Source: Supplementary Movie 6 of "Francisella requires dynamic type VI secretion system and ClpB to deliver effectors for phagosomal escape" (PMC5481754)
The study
The authors use live fluorescence microscopy, gene deletions and infections to study the type VI secretion system (T6SS), a protein-delivery machine, of the intracellular bacterium Francisella novicida, and the role of the unfoldase ClpB.

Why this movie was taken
Other movies show bacteria on agarose pads; this one shows bacteria in live, unprimed primary mouse bone marrow-derived macrophages (BMDMs). Bacteria are F. novicida U112 iglA-sfGFP clpB-mCherry2, with no T6SS gene deleted. Left: phase contrast ("BMDM"). Middle: GFP channel ("IglA"), IglA-sfGFP, a T6SS sheath protein. Right: mCherry channel ("ClpB"), ClpB-mCherry2. All are shown in grey. Five example series, numbered at bottom left, play one after another; each lasts 10 min at one frame per 30 s, and the printed clock runs 0-600 s, apparently restarting for each series. Each panel is 30 x 30 µm. Infection was about 30 min to 1 h before imaging (the paper gives both); clock zero is not the start of infection.

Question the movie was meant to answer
How are IglA and ClpB distributed in bacteria within live macrophages, does either distribution change over time, and how do the two compare?

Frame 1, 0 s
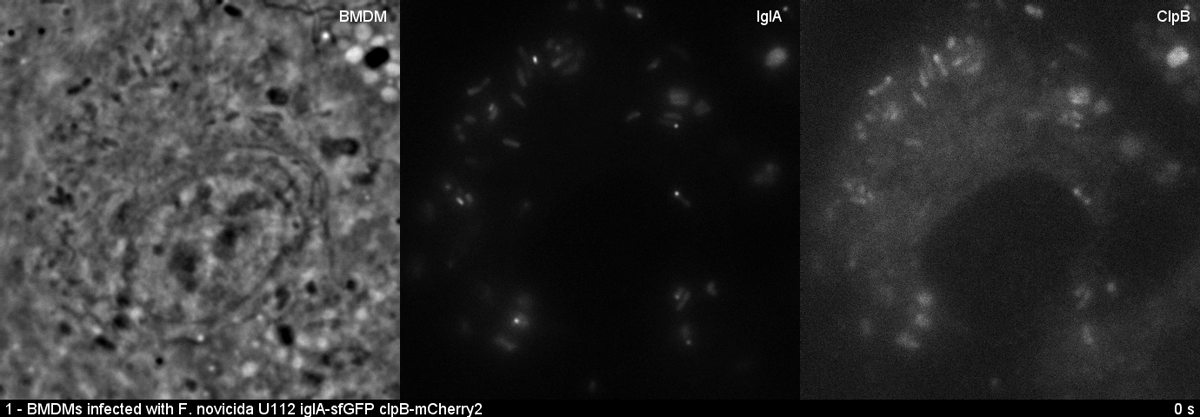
The system is a mouse macrophage carrying living *Francisella novicida*, many of which hold the T6SS sheath protein IglA in a concentrated form. From work on T6SSs generally, IglA and IglB polymerise into a sheath around an inner tube. Contraction drives the tube and its effectors through a neighbouring membrane, and an unfoldase then recycles the spent sheath. *Francisella* lacks the usual unfoldase, ClpV, so ClpB is the candidate, though it also acts as a general chaperone on aggregated protein. *Francisella* needs its T6SS to escape the phagosome into the cytosol. The series can test whether IglA structures come and go inside the host, and whether ClpB gathers where they do.

The rod-shaped bacteria lie in the cytoplasmic region around the large nucleus, singly and in clusters. Most show dim IglA throughout the cell, probably unassembled subunits, while several have one compact bright focus, probably an assembled or contracted sheath; a still cannot separate these. ClpB fills the bacteria more evenly, with some uneven patches. One bacterium at the nuclear edge has two ClpB spots near a bright IglA focus. The ClpB-channel haze that spares the nucleus is probably macrophage autofluorescence. Without a vacuole marker, phagosomal and cytosolic bacteria cannot be told apart.

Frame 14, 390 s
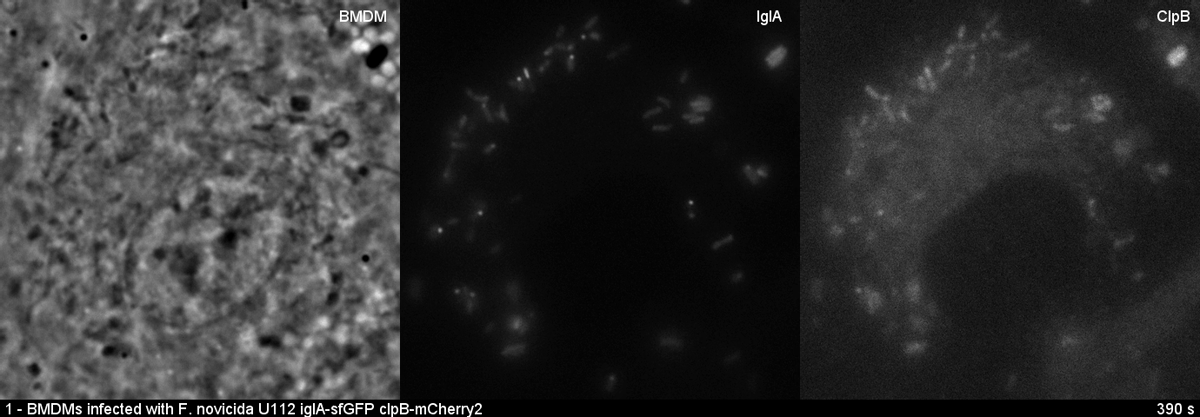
The bacteria redistribute IglA within minutes while inside the macrophage, which suggests that T6SS sheaths are being assembled and taken apart. One rod at the nuclear edge can be followed throughout, because it turns only a little between samples. Its IglA focus at one end has a ClpB spot over it from 0 to 60 s, fades by about 90 s, and leaves even IglA until 210 s, as expected if the sheath returned to the subunit pool. A new focus then forms at the opposite end by 240-270 s, and by 330 to 390 s both ends carry one, so the same cell probably builds again and is not tied to one pole. A shift in depth could add to the dimming. Meanwhile other foci appear in the upper cluster by 120 s, and by 390 s a different set of bacteria carries them. Contraction itself is too fast to resolve at this sampling.

ClpB stays mostly spread through the bacteria, with occasional spots. Near the lower edge of the nucleus, a ClpB spot coincides with an IglA focus at 180 s, but a rod seen end-on could also look like this.

The bacteria also shift and turn. *F. novicida* is non-motile, so host cytoplasmic movement is the likely cause.

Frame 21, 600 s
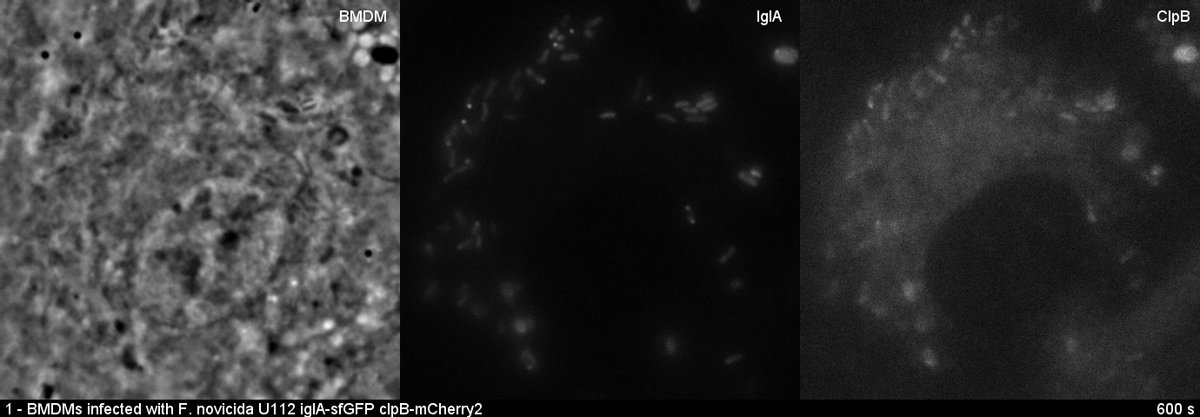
Bacteria keep turning over their IglA structures up to the end of this first series, and some last longer than others. At the edge of the cluster low on the left of the nucleus, two IglA foci that were present by 390 s still stand out at 420 s, now both with a matching ClpB spot. Both proteins are diffuse there by 510-540 s, probably through sheath disassembly, although these cells also blur. The rod at the right nuclear edge keeps an IglA focus at each end to 600 s, while its ClpB is only modestly concentrated, so neither structure is clearly being recycled.

The upper-left bacteria make a stronger case for recycling. One rod has a strong IglA focus at one end by 510 s, a bright ClpB spot on it at 540 and 570 s, and a weaker IglA focus with spread-out ClpB by 600 s. A neighbour has an IglA focus by 480 s while its ClpB is still spread out, and a ClpB spot joins it by 540 s. Both fit ClpB binding a sheath after it forms, presumably once contracted, but contraction itself is not seen. Many bacteria still show spread-out ClpB, consistent with a free pool and its general chaperone work.

The upper-right bacteria realign alongside moving host filaments, supporting passive transport.

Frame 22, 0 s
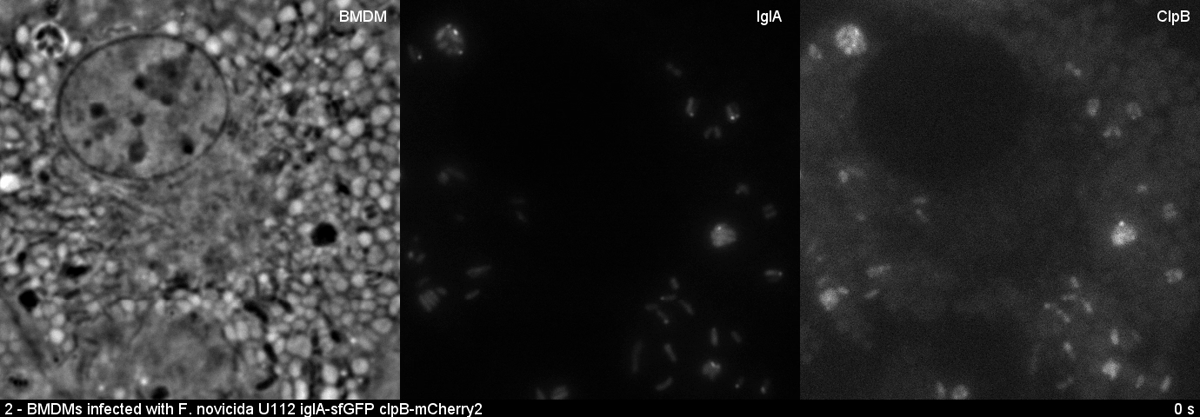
The movie now starts a second infected field, so the differences from the previous frame are between cells rather than changes over time. This macrophage cytoplasm is crowded with round, vesicle-like bodies around a smooth nucleus, and a second nucleus, probably a neighbouring cell's, lies below.

The bacteria occur singly and as compact round groups. The group beside the upper nucleus coincides with a ring-bounded body in phase contrast, which suggests that some bacteria share a vacuole. With no membrane marker, this remains a guess, and the loose rods could be either vacuolar or cytosolic.

Again, only some bacteria concentrate IglA. Several rods to the right of the nucleus have a bright focus near one end, while their ClpB is more even, as expected if those sheaths are not being recycled. In the compact group farther right, a bright ClpB spot protrudes from the edge about 0.4 µm from the nearest bright IglA focus. That is close enough to suggest ClpB at a contracted sheath, but too far to call a clear overlap, and it could belong to a neighbouring bacterium.

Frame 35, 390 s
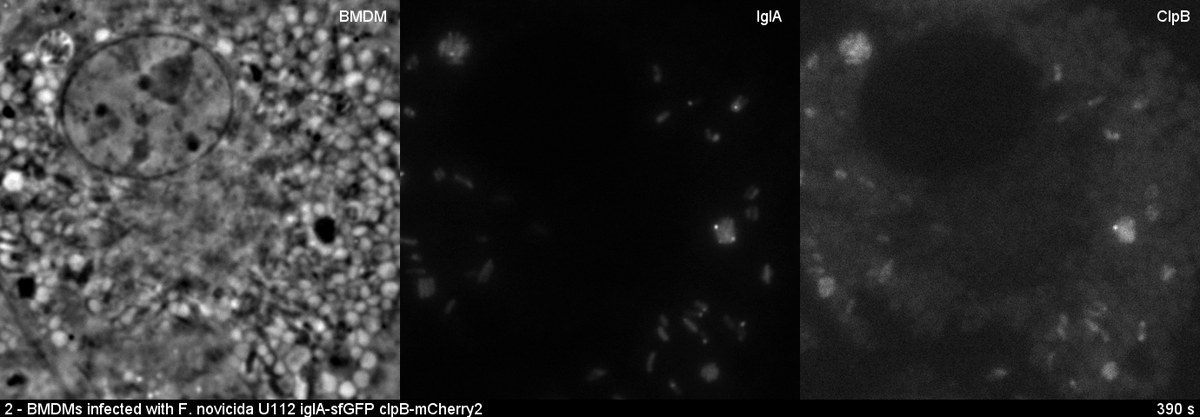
The bacteria keep remodelling IglA in this second macrophage, and one loose rod to the right of the nucleus shows the pool being drawn into a sheath. It carries dim IglA along its length at 240 s, a focus at one end by 270 s, and a bright focus at 300-360 s while the rest of the cell almost empties of IglA. ClpB stays even along it until 330 s and gathers at the focus by 360 s. A neighbouring rod has a strong IglA focus at 240-270 s, a ClpB spot on it at 300 s, and diffuse IglA by 390 s. This order fits sheath growth, probable contraction, ClpB binding and disassembly, with contraction itself not resolved.

The compact group farther right behaves differently. Its edge ClpB spot is present from the start, with only a small, weak IglA spot under it from 30 to 270 s. IglA there becomes almost three times brighter by 300 s and stays bright at 390 s. Such a long-lived ClpB spot may mark a sheath remnant or another aggregate.

In the packed group beside the upper nucleus, foci come and go, and IglA is mostly diffuse at 330-360 s before a focus begins to return at 390 s. The rods turn inside a persistent ring-bounded body, which supports a shared vacuole without proving it.

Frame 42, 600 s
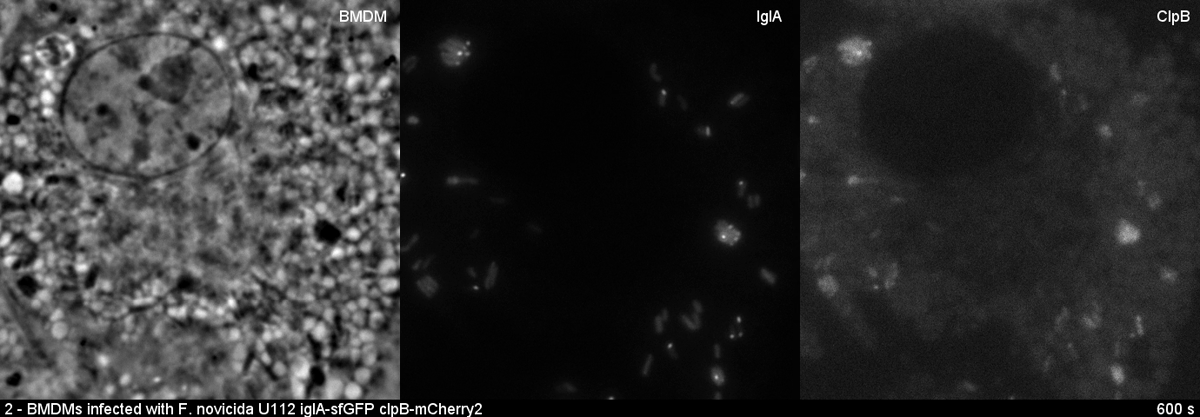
The bacteria complete some sheath cycles and rebuild elsewhere, so T6SS assembly in this macrophage looks repeated. In the loose rod right of the nucleus, the IglA focus is bright at 390 s, half as bright at 420 s with a ClpB spot still on it, and gone by 450 s, when both proteins lie along the cell. IglA elsewhere in the cell recovers as the focus fades, as expected if ClpB returns sheath subunits to the pool. The neighbouring rod, diffuse from 390 s, has a new focus by 540-570 s. In the packed group beside the upper nucleus, the focus returning at 390 s strengthens and several bacteria carry foci by 570-600 s, although turning rods could expose some of them.

In the compact group farther right, the edge ClpB spot persists until 510 s and has gone by 540 s, yet the bright IglA focus beneath it stays to 600 s. ClpB loss therefore does not coincide with sheath disassembly here. ClpB may have let go of a structure it could not dismantle, or two structures may overlap while the group rotates. Low on the left, an IglA focus is present by 510-540 s and a ClpB spot overlaps it by 600 s, consistent with recruitment after assembly.

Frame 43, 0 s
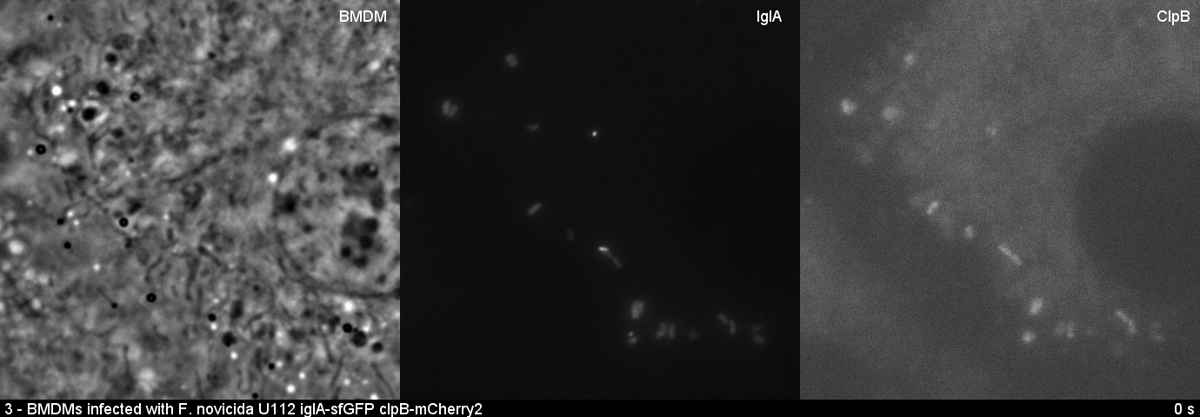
The movie now moves to a third infected field, so differences from the previous frame are between cells, not a response over time. The bacteria here are mostly single or in small groups, with no large packed cluster like those in the second field. Many lie along the border of the brighter cytoplasmic haze, curving below the nucleus. This is probably the edge of the thicker host cytoplasm, but phagosomal and cytosolic bacteria still cannot be separated.

IglA is again concentrated in only a few bacteria. Below and left of the nucleus, a long rod, or two cells end to end and perhaps dividing, has a strong IglA focus near one end, while ClpB extends along its length. Farther up, a compact IglA focus has only faint ClpB nearby. Both would fit sheaths not yet being recycled, but contraction state is unknown. One rounded ClpB-channel body lacks clear IglA and could be an autofluorescent host granule, so such spots alone are weak evidence.

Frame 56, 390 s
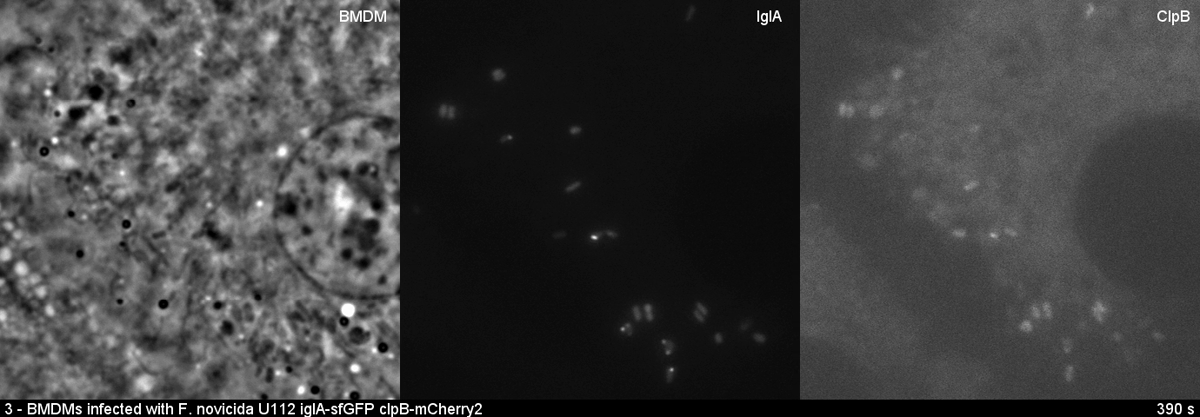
One bacterium now shows the recycling sequence very clearly. The cell at one end of the end-to-end pair below and left of the nucleus has a strong IglA focus at its outer pole with spread-out ClpB at 0 s. ClpB begins to gather by 30 s and is a compact spot there at 60 s. The IglA focus is already weaker at 90 s, and by 120 s both proteins are again spread along the rod. This order fits ClpB recruitment to a contracted sheath, followed by disassembly that returns IglA to the subunit pool within about a minute. A new IglA focus forms by 330 s, with no clear ClpB spot, and ClpB joins it by 390 s. The pair turns by less than about 35° between samples, so the second focus can be placed at the same outer pole of the same cell, which probably reuses that site.

Farther up, another bacterium's IglA focus weakens and returns several times, is strong with a ClpB spot at 210 s, and spreads by 240-270 s, though depth shifts could contribute to its flicker. Lower bacteria gain IglA foci by about 240-270 s, mostly without matching ClpB spots, probably sheaths at an earlier stage. Contraction itself remains unresolved.

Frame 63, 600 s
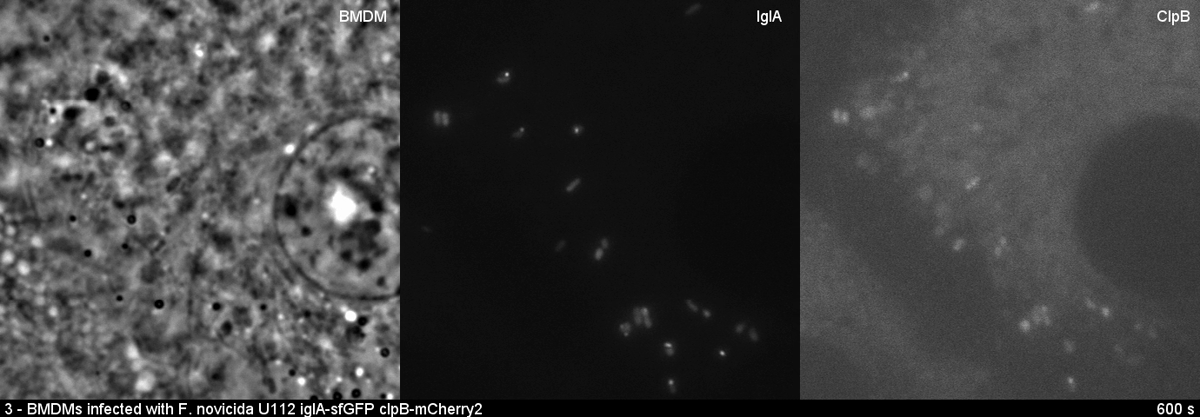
The bacteria complete a second apparent sheath-recycling episode here, while others begin new ones. In the end-to-end pair below and left of the nucleus, ClpB stays on the bright IglA focus at 420 s. The focus weakens at 450 s and is less than half as bright by 480 s with ClpB still concentrated there, and by 510 s both proteins are largely spread through the two rods. ClpB probably holds on to the contracted sheath while dismantling it. From first IglA focus to dispersal this episode takes about 3 min, with ClpB concentrated for roughly 90 s, although the rods also turn.

Far to the upper left, a previously diffuse bacterium shows an IglA focus by 540 s that brightens to 600 s, when a ClpB spot first appears with it, repeating the IglA-before-ClpB order. A single bacterium nearer the nucleus regains a bright IglA focus by 600 s without a clear ClpB spot, probably at an earlier stage. Among the lower bacteria, the lowest has matching IglA and ClpB spots by 570 s, while another IglA focus lacks an obvious partner. Contraction remains unseen.

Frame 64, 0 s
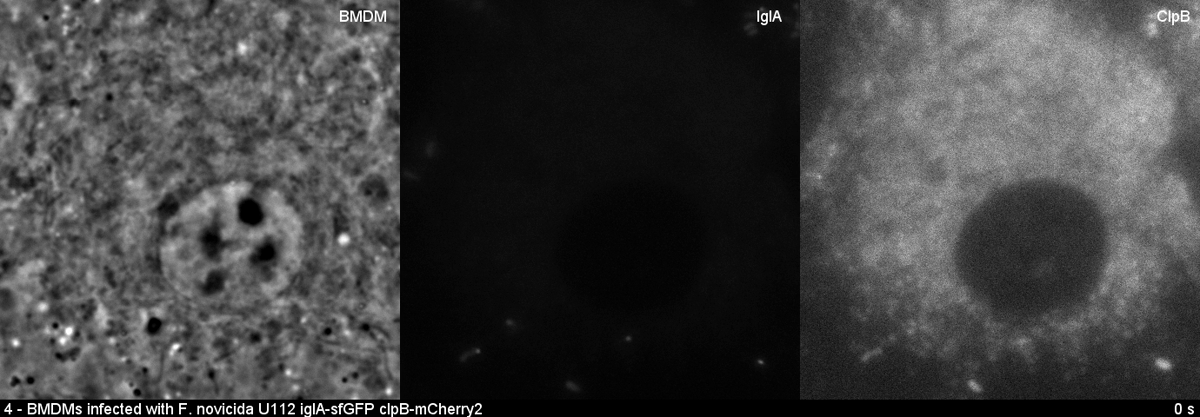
The movie now moves to a fourth infected field, so differences from the previous frame are between cells, not a response over time. This macrophage carries few bacteria in view, mostly scattered below the nucleus near the edge of the brighter cytoplasmic haze, with a few more at the left and upper right margins. They probably lie in thinner peripheral cytoplasm, but phagosomal and cytosolic bacteria still cannot be separated.

Even with so few bacteria, several concentrate IglA. A rod at lower left has a brighter IglA spot at one end while ClpB extends along its length, and the bacterium at lower right has a compact IglA focus within a broader ClpB signal. Both fit sheaths that ClpB is not yet dismantling, though contraction state is unknown. A small IglA focus just below the nucleus has no distinct ClpB partner, but granular host signal there, probably autofluorescence, could hide a weak one.

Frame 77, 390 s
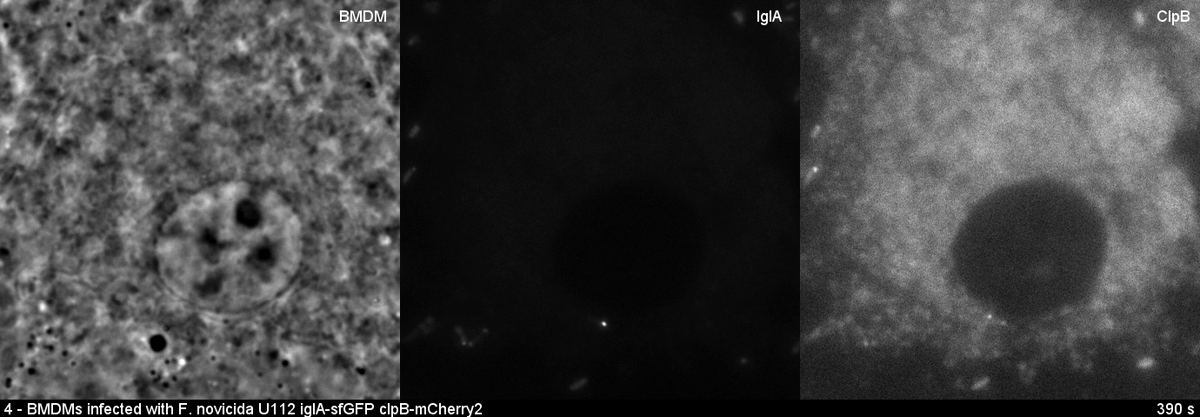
One bacterium just below the nucleus holds an IglA focus throughout, and ClpB gathers at it. The focus is dim until 120 s, about three times brighter at 150 s with a ClpB spot on it, dimmer again at 210-300 s, and bright by 390 s. It also blurs at 90 s, so depth shifts explain part of this flicker rather than steady sheath growth. By 240 s a second ClpB spot lies about 1 µm away without IglA, and the two travel together as they change sides, probably at opposite ends of one cell or in an attached pair.

At lower left, a rod loses an end focus of IglA by 60 s, stays diffuse, and builds a new one from 270 s. ClpB is still along the rod at 300 s and joins the focus at 330-390 s. This again places ClpB after IglA and fits binding to a contracted sheath. The lower-right bacterium largely loses its IglA focus between 90 and 120 s while ClpB stays broad, consistent with disassembly between samples or a change in depth.

At the left margin, a rod has a sharp ClpB spot at one tip from about 330 s over only a small IglA tip signal, so ClpB spots may also mark late sheath remnants or other aggregates.

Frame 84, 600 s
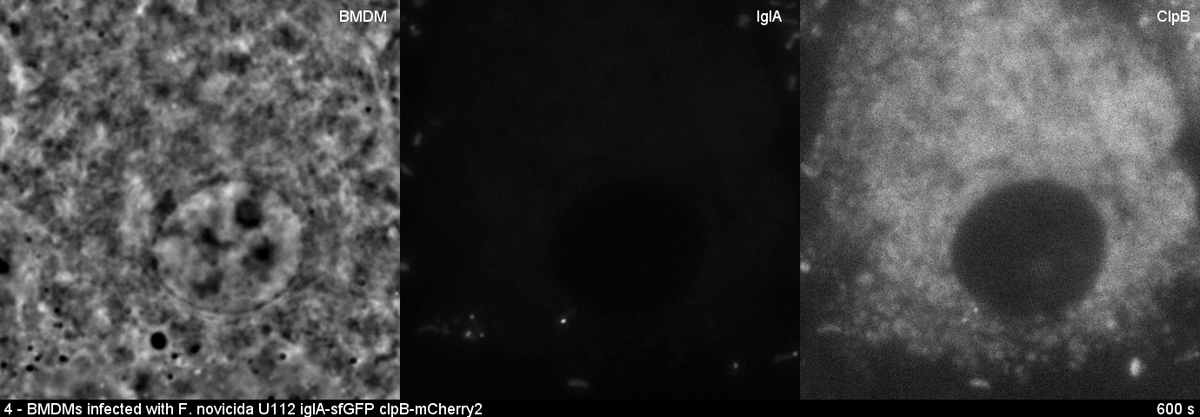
The bacterium just below the nucleus keeps its IglA structure to the end of the series, so it has stayed concentrated for the full 10 min, much longer than the episodes of one to a few minutes in the third field. The focus drifts about 3 µm along the lower nuclear border, and two ClpB spots travel with it. One overlaps IglA in most samples and is strong at 450 and 510-570 s. The other stays about 1 µm away and by 600 s lies on the other side of the focus. This shared movement favours one turning cell or an attached pair over a chance neighbour. If ClpB is on a contracted sheath, disassembly is slow or incomplete here, or sheaths succeed one another at this site.

The lower-right bacterium regains a bright IglA focus by 480 s and keeps it to 600 s while ClpB fills the cell, probably a rebuilt sheath, although ClpB also brightens as the cell turns, so depth may contribute. Several lower-left bacteria show stronger IglA foci by 510-600 s without clear ClpB partners. At the left margin, the sharp ClpB spot lasts to 570 s although the small IglA tip signal beside it has gone by 420 s, and it no longer stands out at 600 s.

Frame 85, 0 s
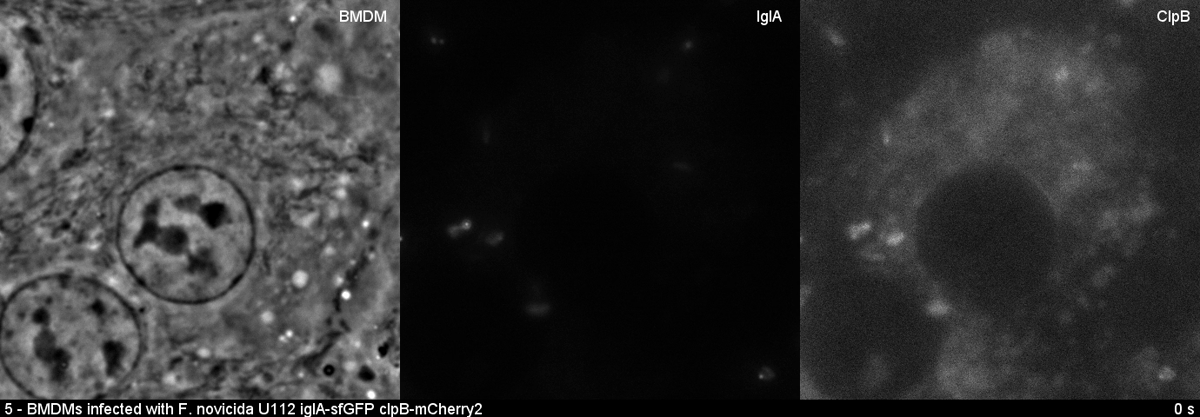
The movie now moves to a fifth infected field, so differences from the previous frame are between cells, not a response over time. Nuclei at the left margin show that more than one macrophage is in view. The bacteria are few and scattered, mostly single or in pairs left of and below the central nucleus, with others toward the periphery. Which macrophage holds each one, and whether it is phagosomal or cytosolic, cannot be told.

IglA is again uneven between bacteria. The group left of the nucleus has bright IglA foci, and its ClpB is also bright and patchy, but crowding makes any sheath-specific match uncertain. The rod between the two lower nuclei carries both proteins along its length, probably mostly unassembled IglA and free ClpB. At lower right, a compact IglA focus sits within broader ClpB, as expected for a sheath not yet being recycled. Diffuse ClpB-channel patches right of the nucleus lack clear IglA and are probably host autofluorescence.

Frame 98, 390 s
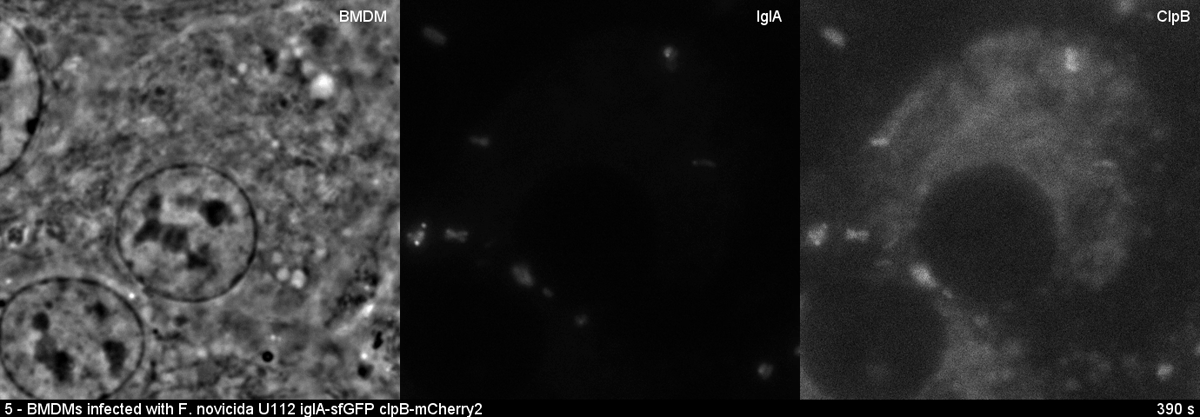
Bacteria again concentrate IglA while ClpB follows only some of these structures, so sheaths at different stages probably coexist in this field. Far above and right of the central nucleus are two bacteria. In one, a faint IglA signal becomes two bright foci by 180 s, and a strong focus persists from 270 to 390 s. The other has brighter ClpB but little focal IglA. Their brightest IglA and ClpB spots lie more than 1 µm apart at 150-240 s and coincide only when the two cells overlap at 270-330 s, so this apparent match is probably two neighbours rather than ClpB on a sheath.

Bacteria beside the central nucleus give better evidence. A pair of rods with even IglA until about 150 s has an IglA focus at one end by 210 s, shifts a few micrometres along the nuclear border into the cleft between nuclei, and has a ClpB spot overlapping IglA at 330 s. This fits assembly followed by ClpB recruitment. Nearby host vesicles also move, supporting passive transport.

At the left margin, a group comes into view from 30 s and its IglA foci change from sample to sample, while their ClpB is less sharply focal. The rods above and left of the nucleus show both proteins mostly along their length.

